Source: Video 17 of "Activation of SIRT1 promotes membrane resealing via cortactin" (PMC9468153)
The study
The authors wound the plasma membrane of cultured cells and isolated mouse muscle fibres with a laser, film the response, and test the roles of the deacetylase SIRT1, its activator resveratrol and the actin-binding protein cortactin.

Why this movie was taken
It follows actin and cortactin together in a wounded cell. A COS7 cell co-expresses actin-GFP (green, actin) and cortactin-mCherry (red, cortactin); no drug or knockdown is described for this experiment. Single panel, both colours overlaid, confocal, 100x oil objective. A 1 µm x 1 µm area was irradiated with a 405 nm laser, 15 times over about 20 s; the methods say sites were chosen near the centre of concave cell edges for the repair assay. The first and last frames carry no wound mark, clock or scale bar. The methods give one image every 5 s for 4 min after injury; the 49 frames fit that period, but this is inferred.

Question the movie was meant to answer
Does the distribution of actin or cortactin change after a laser wound, and if so, where and when?

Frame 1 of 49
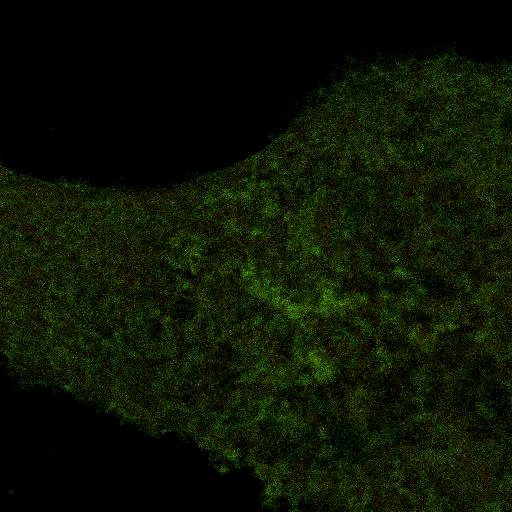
This COS7 cell, a fibroblast-like monkey kidney line, keeps its plasma membrane backed by a thin actin cortex that constantly assembles and disassembles. Actin-GFP reports both filaments and the free monomer pool; cortactin-mCherry reports a protein known to bind the Arp2/3 complex and stabilise branched filaments. In other wounded cells, calcium entering through the breach triggers vesicle fusion and remodelling of the cortex, which is often cleared locally and then rebuilt around the hole (PMC8509258). The experiment asks whether actin and cortactin are redistributed to such a wound, and in what order.

Here the cell looks unperturbed. Actin is spread through the cytoplasm with modest patches and a short irregular band in the cell's interior, probably denser filament meshwork, although local thickness could contribute. Cortactin is dim and broadly follows actin, being stronger along the band and patches, as expected of a filament-binding protein, though bleed-through or colour compression could imitate this; it has no focus of its own. The concave margin is smooth, as expected of an edge held under tension between adhesions, and neither protein is concentrated along it; the opposite margin is more ragged, with small actin-containing tufts that may be ruffles or retraction remnants. No gap or local accumulation marks a wound, so this is either just before injury or too soon after it for a visible response, and it serves as the baseline.

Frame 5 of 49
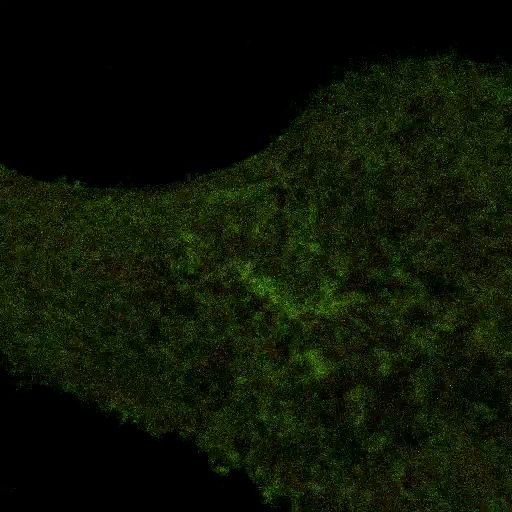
The cell is already beginning to gain actin beneath one stretch of its concave margin. Over these first five frames, about 20 s at the inferred rate, the cortex and cytoplasm just inside that edge rise by roughly a quarter relative to the rest of the cell, and a faint actin band running parallel to the margin becomes easier to see. Filament assembly or alignment at the edge would do this, and it is the kind of edge chosen for irradiation. If the laser fired before the first frame, unbleached actin-GFP flowing back in would look the same at this stage.

Cortactin signal in the same stretch rises by a similar small fraction, without forming a spot, so the two proteins increase together as far as these faint signals can tell. A small actin-poor gap a little deeper is present from the first frame and does not change, so it is probably an ordinary space in the meshwork and not a fresh hole. The interior actin band and patches stay in place and the margin does not retract, so any damage has not caused general collapse of the cytoskeleton.

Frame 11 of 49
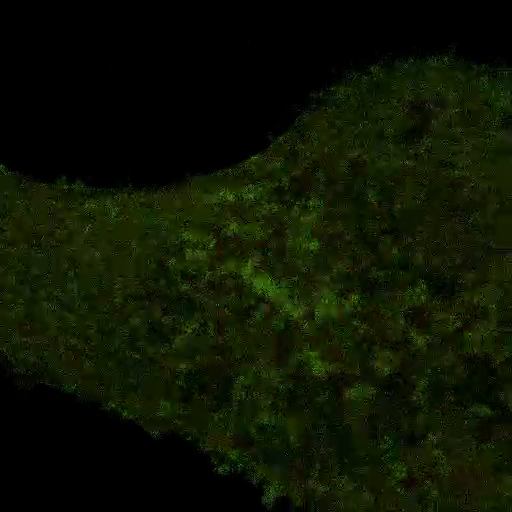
The cell keeps the actin it has gained beneath the concave margin and adds to it slowly: by now, about 50 s into the series at the inferred rate, that stretch stands roughly a third higher than at the start relative to the rest of the cell. The gain is a broad haze with a few patches, and has no ring or sharp spot. Cortactin signal there remains slightly raised but has stopped climbing. The actin-poor gap noted earlier is harder to make out, but compression now blurs detail this fine and it has not clearly filled.

Deeper in the cell, the bent actin band loses one arm over several frames while the other persists. That gradual, one-sided loss probably reflects ordinary filament turnover or a small shift out of focus, and nothing ties it to injury. The margin holds its shape, so the cell stays attached and its edge has not collapsed.

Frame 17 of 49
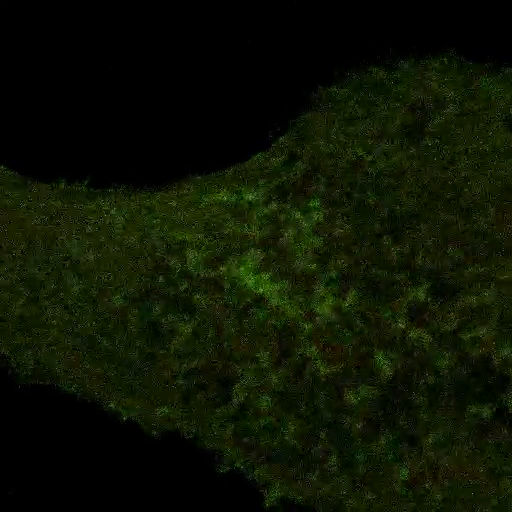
The cell continues to build actin beneath the concave margin while turning over its interior meshwork patch by patch. The margin zone is now about half as strong again, relative to the rest of the cell, as in the first frame. Within it two small patches sharpen and form a short streak parallel to the edge. Cytoplasm farther along the same arm of the cell gains much less, which argues against a general tilt or focus change and for local accumulation. Cortactin stays modestly raised there and forms no focus of its own.

Deeper in the cell, one small actin patch fades gradually over this interval, while another a short distance away appears around frame 13 and persists. Loss at one spot and gain at another, within about 30 s at the inferred rate, fits local filament disassembly and new assembly better than a uniform focus shift or bleaching, though membrane undulating through the thin optical section could also do this. The surviving arm of the interior band stays in place, so its filaments are either stable or replaced as fast as they are lost. The margin holds its shape.

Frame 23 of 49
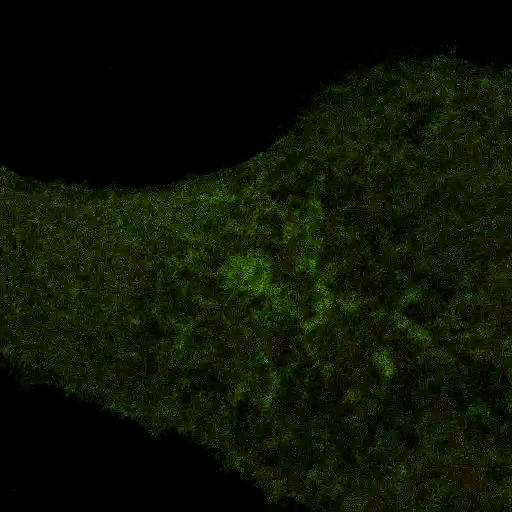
The cell adds actin to the margin zone faster than before, while it reshapes the surviving arm of its interior band from an elongated strip into a compact, rounded patch. Beneath the concave margin, actin rises to about 60% above its starting level relative to the rest of the cell, most steeply around frames 19–21 and next to the edge itself. Cortactin there changes little, so the ratio of cortactin to actin begins to fall; new filaments may be accumulating that bind little cortactin.

In the interior, over about 30 s at the inferred rate, the end of the arm nearer the concave margin broadens from about frame 18, while the tail pointing deeper into the cell thins and is mostly faint by frame 23. The patch becomes only slightly brighter as it rounds up, so uneven turnover, with assembly at one end and loss at the other, probably explains this better than myosin pulling the same filaments together. The arm is therefore less stable than I suggested at frame 17. Beside it, separate actin patches become more continuous, forming a curved, broken strand. Because the band was present from the start, its rounding is not clear recruitment to a wound. The margin holds its shape.

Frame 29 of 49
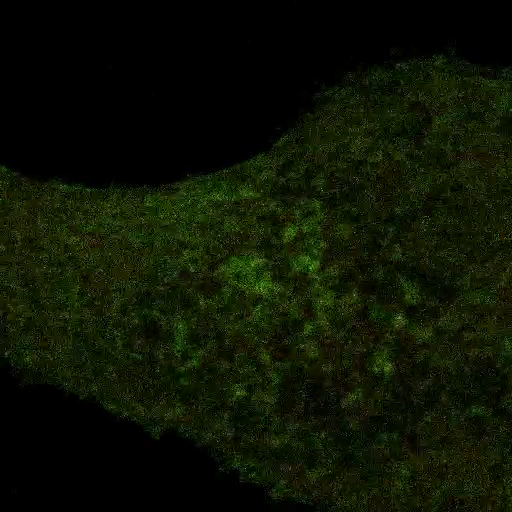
The cell's margin zone is now clearly richer in actin than at the start, and its rapid build-up levels off. Next to the edge actin rises a little more, and the streak just beneath looks somewhat longer and more continuous, perhaps because filaments are being added or aligned along the tensioned edge; the zone as a whole holds about 60% above its starting level relative to the rest of the cell. In laser-wounded HeLa cells, actin likewise built up over the damaged area without a ring (PMC6636100), so this is compatible with repair, although no wound is marked here. Cortactin does not follow the actin rise, remaining only slightly raised.

Deeper in the cell, the rounded patch proves to be a passing state. From about frame 26 it loses its compact outline, fading mainly on the side nearest the concave margin and leaving an irregular remnant. In the neighbouring strand the deeper segment fades, while the segment nearer the margin thickens into a small cluster of patches. These opposite changes within about 30 s, at the inferred rate, again fit local filament turnover, although undulation of the cortex through the optical section could contribute. The margin neither retracts nor clearly bulges.

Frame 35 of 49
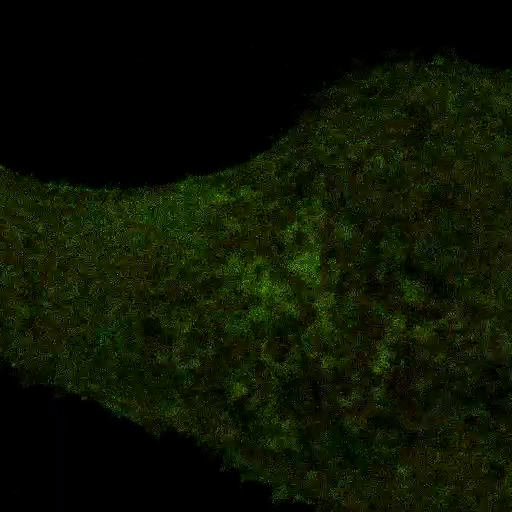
The cell holds its raised actin beneath the concave margin without adding much, and keeps rebuilding its interior actin. The margin streak breaks back into patches, but the haze around it persists, so that whole stretch stays about 60% above its starting level relative to the rest of the cell. A steady level means assembly and loss are now roughly balanced there. Cortactin signal in this zone is flat or slightly lower, again not matching actin.

In the interior, from about frame 31, the irregular remnant I described at frame 29 extends deeper into the cell as a ragged diagonal meshwork while its margin-facing side thins, and this shape persists through frame 35. The neighbouring cluster fills in at its deeper end, while a separate small streak toward the opposite margin is lost. Assembly and disassembly side by side over about 30 s again favour local filament turnover. The exact onset is uncertain because compression sharpness jumps at frame 31, and cortical undulation remains possible. The concave margin nearly holds its shape, while one tuft at the ragged opposite margin withdraws.

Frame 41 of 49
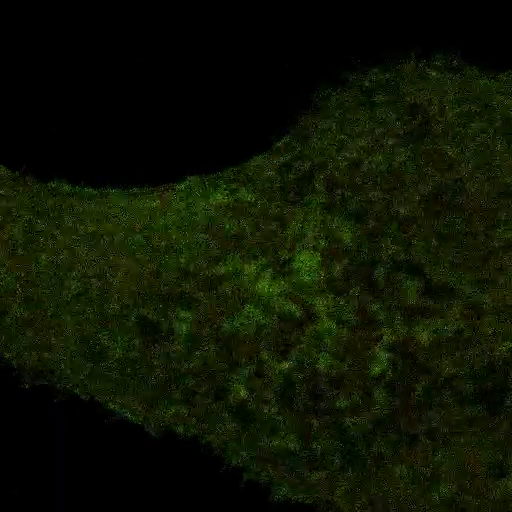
The cell keeps its actin-rich zone beneath the concave margin, and the edge over it begins to push out slightly. Actin there stays at about the same raised level through this interval, with its patches in place, while a small outward bump becomes visible where the zone touches the edge. Assembly against the membrane could push it out, or membrane added at a repair site could; in laser-wounded C2C12 muscle cells, fused membrane forms a convex patch over the injury within minutes (PMC6594621). The bump is too small to decide between these or an ordinary ruffle. A faint hint of cortactin signal lies just beneath the edge at frame 41, too weak and too close to compression noise to call recruitment.

Deeper in the cell, the neighbouring cluster condenses into a compact, rounded patch. Its deeper end persists, while the margin-facing part fades gradually from about frame 37. The ragged diagonal meshwork beside it splits into separate patches, and a small new actin patch deeper in the cell is distinct by frame 38 and lasts through frame 41. Such mixed gain and loss over about 30 s, at the inferred rate, again suits local assembly and disassembly, and the rounding resembles what the first patch did around frame 23.

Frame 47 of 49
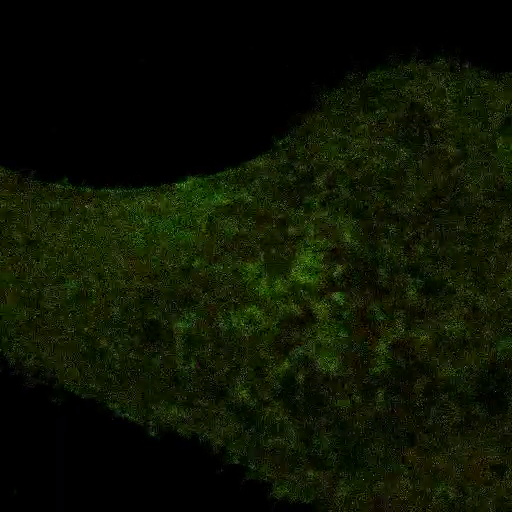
The cell resumes building actin beneath the concave margin, adding to a zone that had held steady for about 100 s. Between about frames 43 and 47, some 210–230 s into the series at the inferred rate, actin there climbs to nearly 80% above its starting level relative to the rest of the cell, and it roughly doubles right beside the small bump. The zone is densest against the edge and thins inward, with no ring. Its steady growth from the start at one stretch of concave edge, followed by this second rise, makes a cortical response to a wound there plausible; slow edge remodelling or local thickening would look similar. Cortactin does not rise with this late gain, and the faint hint at frame 41 does not develop.

Deeper in the cell, the rounded patch loses its compact outline and extends toward the neighbouring meshwork. By frame 47 the two border an actin-poor gap in a rough V, while the small patch I noted deeper in the cell has faded. The gap forms too late to be a fresh laser hole, and probably reflects continuing turnover.

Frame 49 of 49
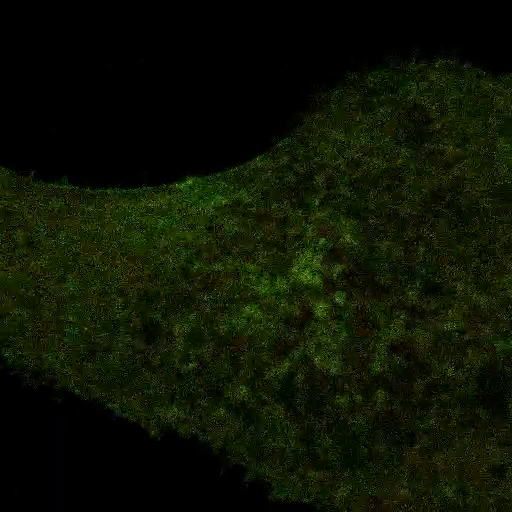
The cell ends the series with its actin-rich zone beneath the concave margin still in place. In the last 10 s or so at the inferred rate, actin beside the edge and its small bump stays at about twice its starting level relative to the rest of the cell, while the haze reaching inward dips only slightly. The cortex there has therefore been enriched progressively and has not fallen back, which exceeds what simple return of unbleached actin-GFP to the level of its surroundings would give.

In the interior, actin is still exchanged between small patches. The arm of the V nearer the margin becomes more diffuse, so the gap between the arms is less distinct, while the opposite arm persists. A small patch toward the ragged margin also fades. This supports reading the gap as passing meshwork turnover and not a hole.

Cortactin remains dim to the end, slightly above its first-frame level beneath the margin but without a focus. Overall, this movie shows sustained actin gain at one stretch of concave margin against continual remodelling elsewhere, and no clear separate recruitment of cortactin. Whether that stretch is the wound cannot be settled, since no wound is marked.

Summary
A COS7 cell backs its plasma membrane with an actin cortex that it constantly assembles and disassembles. In other wounded cells, calcium entry triggers local loss and then rebuilding of cortex around the hole (PMC8509258). Cortactin is known to stabilise branched actin.

Here actin was patchy at the start, with a bent interior band and no enrichment at the concave margin. All times assume one image every 5 s. Beneath one stretch of that margin, actin then rose steadily relative to the rest of the cell: about a quarter by 20 s, half by 80 s and 60% by 110 s. It held there until about 205 s, then rose again to nearly 80%, and to about double beside a small outward bump at the edge. Meanwhile the interior band lost one arm by about 50 s, and the other rounded into a patch by about 110 s, then spread into a ragged meshwork by about 170 s. A neighbouring cluster condensed by about 200 s and then loosened, so interior changes look like mixed local turnover. Cortactin signal was dim and mostly followed actin; at the margin it rose slightly in the first 30–50 s and then levelled off.

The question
Yes for actin, if the enriched stretch is the wounded one; not clearly for cortactin. Actin accumulates progressively beneath part of the concave margin, from the first frames to the last, while cytoplasm farther along the same arm gains only about 8% and the far side of the cell loses about 10%. The site fits the stated choice of wound position. The lack of a ring does not argue against repair: in laser-wounded HeLa cells actin also rose over the damaged area without one (PMC6636100). But no wound is marked, and the dark bite that the laser leaves at the concave edge in another cell filmed in this study is not seen here. Cortactin's early rise, about 20%, is broad and shared by neighbouring cytoplasm, and does not continue with actin. Bleed-through and colour compression limit what can be said about it.

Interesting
1. Beneath the margin, cortactin signal and actin rise together for the first 30–50 s, then actin continues alone, so their ratio next to the edge falls from about 0.7 to 0.5. Cortactin-binding branched filaments may come first and cortactin-poor filaments, perhaps made by formins, later. I am fairly sure of the actin rise and much less sure of the cortactin part. Separate-channel imaging, with Arp2/3 or formin inhibitors, would test this.

2. The late actin zone lies under a small bump at the edge (from about frame 41). In wounded C2C12 muscle cells, fused membrane makes a convex patch over the injury (PMC6594621), so this could be repair, but a starting ruffle would look similar. Confidence is moderate for the bump and low for its cause. Marking the wound, adding a dye that enters through holes, and comparing unwounded or calcium-free cells would separate these.

3. The ragged margin dims, loses actin tufts and retracts in places between about frames 11 and 41, one tuft withdrawing near frames 30–33, while the concave edge gains actin. Adhesion or contractility may differ between edges, or actin may be redistributed. Confidence is moderate for the change and low for the cause. Paxillin imaging and myosin inhibition, with unwounded controls, could test it.

